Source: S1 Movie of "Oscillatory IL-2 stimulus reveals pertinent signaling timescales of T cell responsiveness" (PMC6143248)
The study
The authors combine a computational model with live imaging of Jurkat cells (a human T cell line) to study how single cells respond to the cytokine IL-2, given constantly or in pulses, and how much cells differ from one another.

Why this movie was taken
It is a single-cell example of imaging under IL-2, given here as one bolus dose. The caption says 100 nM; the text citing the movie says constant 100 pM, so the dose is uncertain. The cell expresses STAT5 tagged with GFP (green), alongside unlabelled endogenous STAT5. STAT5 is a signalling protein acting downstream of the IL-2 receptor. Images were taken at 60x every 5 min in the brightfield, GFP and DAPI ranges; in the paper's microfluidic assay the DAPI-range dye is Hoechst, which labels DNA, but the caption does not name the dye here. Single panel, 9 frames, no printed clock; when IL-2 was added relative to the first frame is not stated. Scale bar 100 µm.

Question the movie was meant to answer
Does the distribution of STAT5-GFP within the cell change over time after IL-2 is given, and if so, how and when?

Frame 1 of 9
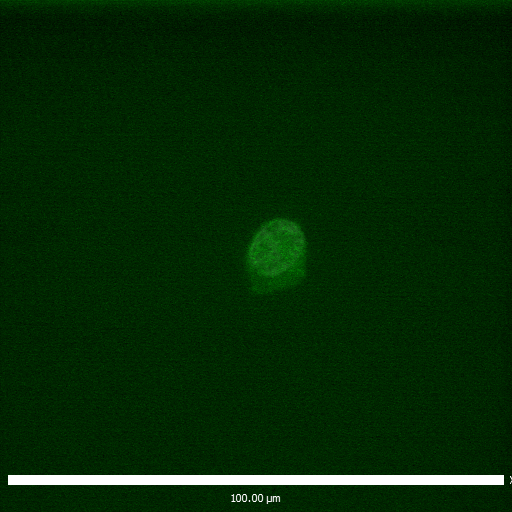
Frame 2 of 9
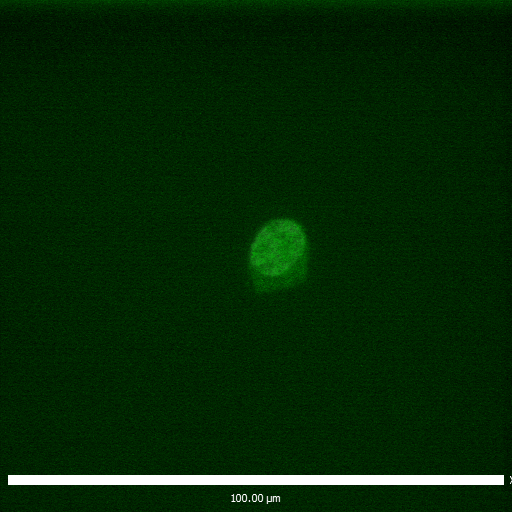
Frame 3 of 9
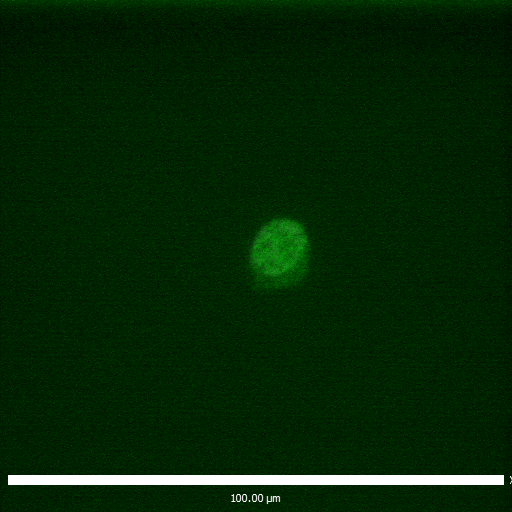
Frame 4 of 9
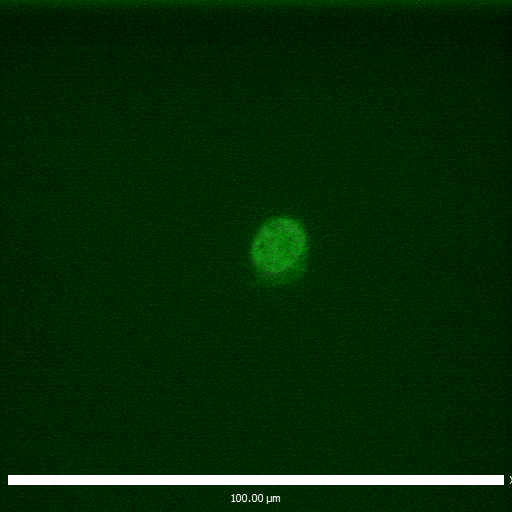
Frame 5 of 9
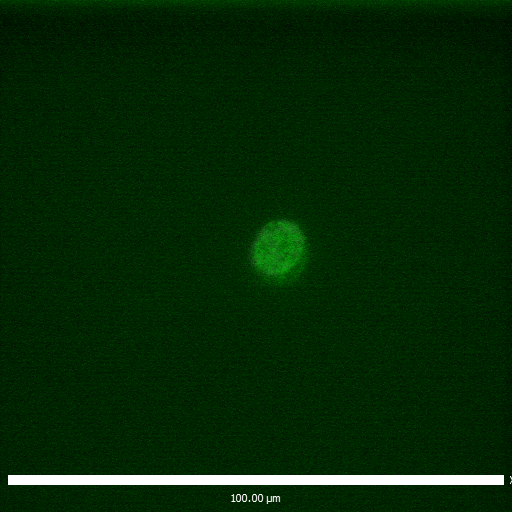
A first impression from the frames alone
Nuclear STAT5-GFP rises in one early step, yet the cytoplasm does not drain. Seen: STAT5-GFP over the nucleus rises by about 40% between frames 1 and 2 and then holds. The cytoplasmic wedge stays as bright or gains 10-15%, and total cell GFP rises by about 30%. Simple transfer from a closed pool should dim the donor compartment. Known: GFP maturation is too slow for new synthesis to explain a 5-min gain. Inference: phosphorylated STAT5 is probably imported and retained, combined with supply from out-of-focus cytoplasm, or with a change in illumination or optical section. A more speculative option is that GFP becomes brighter or less hidden when STAT5 changes its assembly state. The step is the movie's best evidence of redistribution, and its missing mass balance is the unexplained part.

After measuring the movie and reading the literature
Nuclear STAT5 rises in one frame; cytoplasm undimmed
In the one cell filmed, the STAT5-GFP signal over the nucleus jumps by about half between the first two images while the visible cytoplasm brightens slightly instead of dimming, and this single uncontrolled movie cannot tell STAT5 entering the nucleus from a change in brightness or focal plane.

STAT5 is expected to enter the nucleus after IL-2, and in a closed pool that should drain the cytoplasm. The first reader saw the nucleus brighten in one 5-min step without cytoplasmic dimming. I could examine one cell in one movie; no control, exposure record, z-stack or known IL-2 time exists, so the cause cannot be settled.

The pixels confirm the observation. The grey DNA-dye nucleus is one still repeated in all nine frames, so I subtracted it. Nuclear GFP then rises from 46.1 to 69.5, about 50% rather than 40%, and stays near 68 through frame 5. The cytoplasmic wedge brightened from frame 1 to 2 in 30 of 30 measurements (15 regions chosen from frame 1 only, with and without registration), by 4-41%. By frame 3, 8 of 30 had dropped below the start. In-plane total GFP rises 36-39%. Display rescaling is excluded with an injected control, and clipping is too small to make the plateau.

Part of the rise is shared by both compartments and part is nuclear: the nucleus-to-wedge ratio rises in 30 of 30 measurements (x1.07-1.45). Against reading this as import, the same ratios change by x0.94-1.66 per interval between frames 2 and 5, when nuclear signal is steady. The ratio step alone therefore proves nothing. Against my shared-gain idea, no measurement isolates the gain: light outside the cell rises by 1.26, but it keeps rising later while the in-plane total falls, so it follows blur.

My best guess, about 50%, is ordinary STAT5 import combined with a change in illumination or optical section. With equal compartment volumes (assumed), import alone should leave the cytoplasm at a quarter of its brightness, whereas a gain near 1.38 with modest transfer fits. Import supplied from outside the section (about 22%) and a purely optical change (about 25%) remain open. Later dimming of the wedge is mixed with retreat and shrinkage of the visible section.

The paper presents the movie as translocation and measures nuclear/cytosolic ratios, which hide shared gain. I opened Figs 1-6; supplementary Figure A, the closest plot, could not be displayed. Live STAT5A-meYFP after erythropoietin shows the same redistribution (PMC13615974). What is left as new is an undimmed cytoplasm over one interval in one cell, probably an imaging issue. A brightness change on STAT5 assembly is untested, about 2%.

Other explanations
(1) Import alone, supplied by cytoplasm outside the section, about 22%. For: one confocal plane need not conserve signal; the nuclear gain is uniform (15 of 15 blocks). Against: the visible donor brightened in 30 of 30 measurements, while with nucleus/cytoplasm volumes of 0.5-1 it should fall to 62-24% (assumed volumes).

(2) Optical or positional change only, no translocation at this step, about 25%. For: the cell image shifts about 2.5 px between frames 1 and 2 and the section is later lost; the ratio changes as much later. Against: a uniform gain would leave the ratio unchanged, and it rises in 30 of 30; edge profiles are similar. A small focal shift could still change it.

(3) GFP becoming brighter or unmasked on STAT5 assembly, about 2%. Not tested here; no evidence beyond the imbalance.

(4) New GFP synthesis, under 1%: synthesis and maturation take longer than 5 min (established knowledge).

(5) Display rescaling, overlay or clipping as the cause: excluded.

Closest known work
Nearest independent paper opened: PMC13615974 (passages). Live STAT5A-meYFP in HeLa EpoR cells moves from nearly equal distribution to mainly nuclear after Epo; confocal at 5-min intervals, nucleus/cytoplasm ratios in its Fig 7C (figure not viewed). Same redistribution; different cell and cytokine. No mass-balance question in the passages read.

PMC6143248 (source, passages and Figs 1-6): same cells, translocation reported as a ratio; total signal not discussed where I read.

PMC6895884 (review, passages): constitutive and cytokine-induced STAT5 shuttling, and almost complete nuclear accumulation of overexpressed STATs on stimulation.

PMC3220678 (search result only, not opened): STAT1 translocation movies analysed with a nuclear stain made once at the end; names cell movement as a confounder.

Left as new: only the undimmed cytoplasm over one interval in one cell, which has mundane optical explanations.

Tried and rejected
Display rescaling: excluded, with an injected positive control. Clipping: a first censoring fit used the wrong variable and was discarded; the refit changes frame 2 by 0.4%. Grey overlay as cause: constant, and removing it enlarges the step. Frozen dye as focus reference: impossible. My earlier registered wedge (+18%) chose pixels partly by frame-2 brightness; replaced by 15 regions chosen from frame 1 only, same direction. Halo as a light meter for gain: dropped, because it keeps rising while the in-plane total falls. Ratio step as proof of import: dropped, because later ratio changes are as large. Supplement Figure A: unavailable.

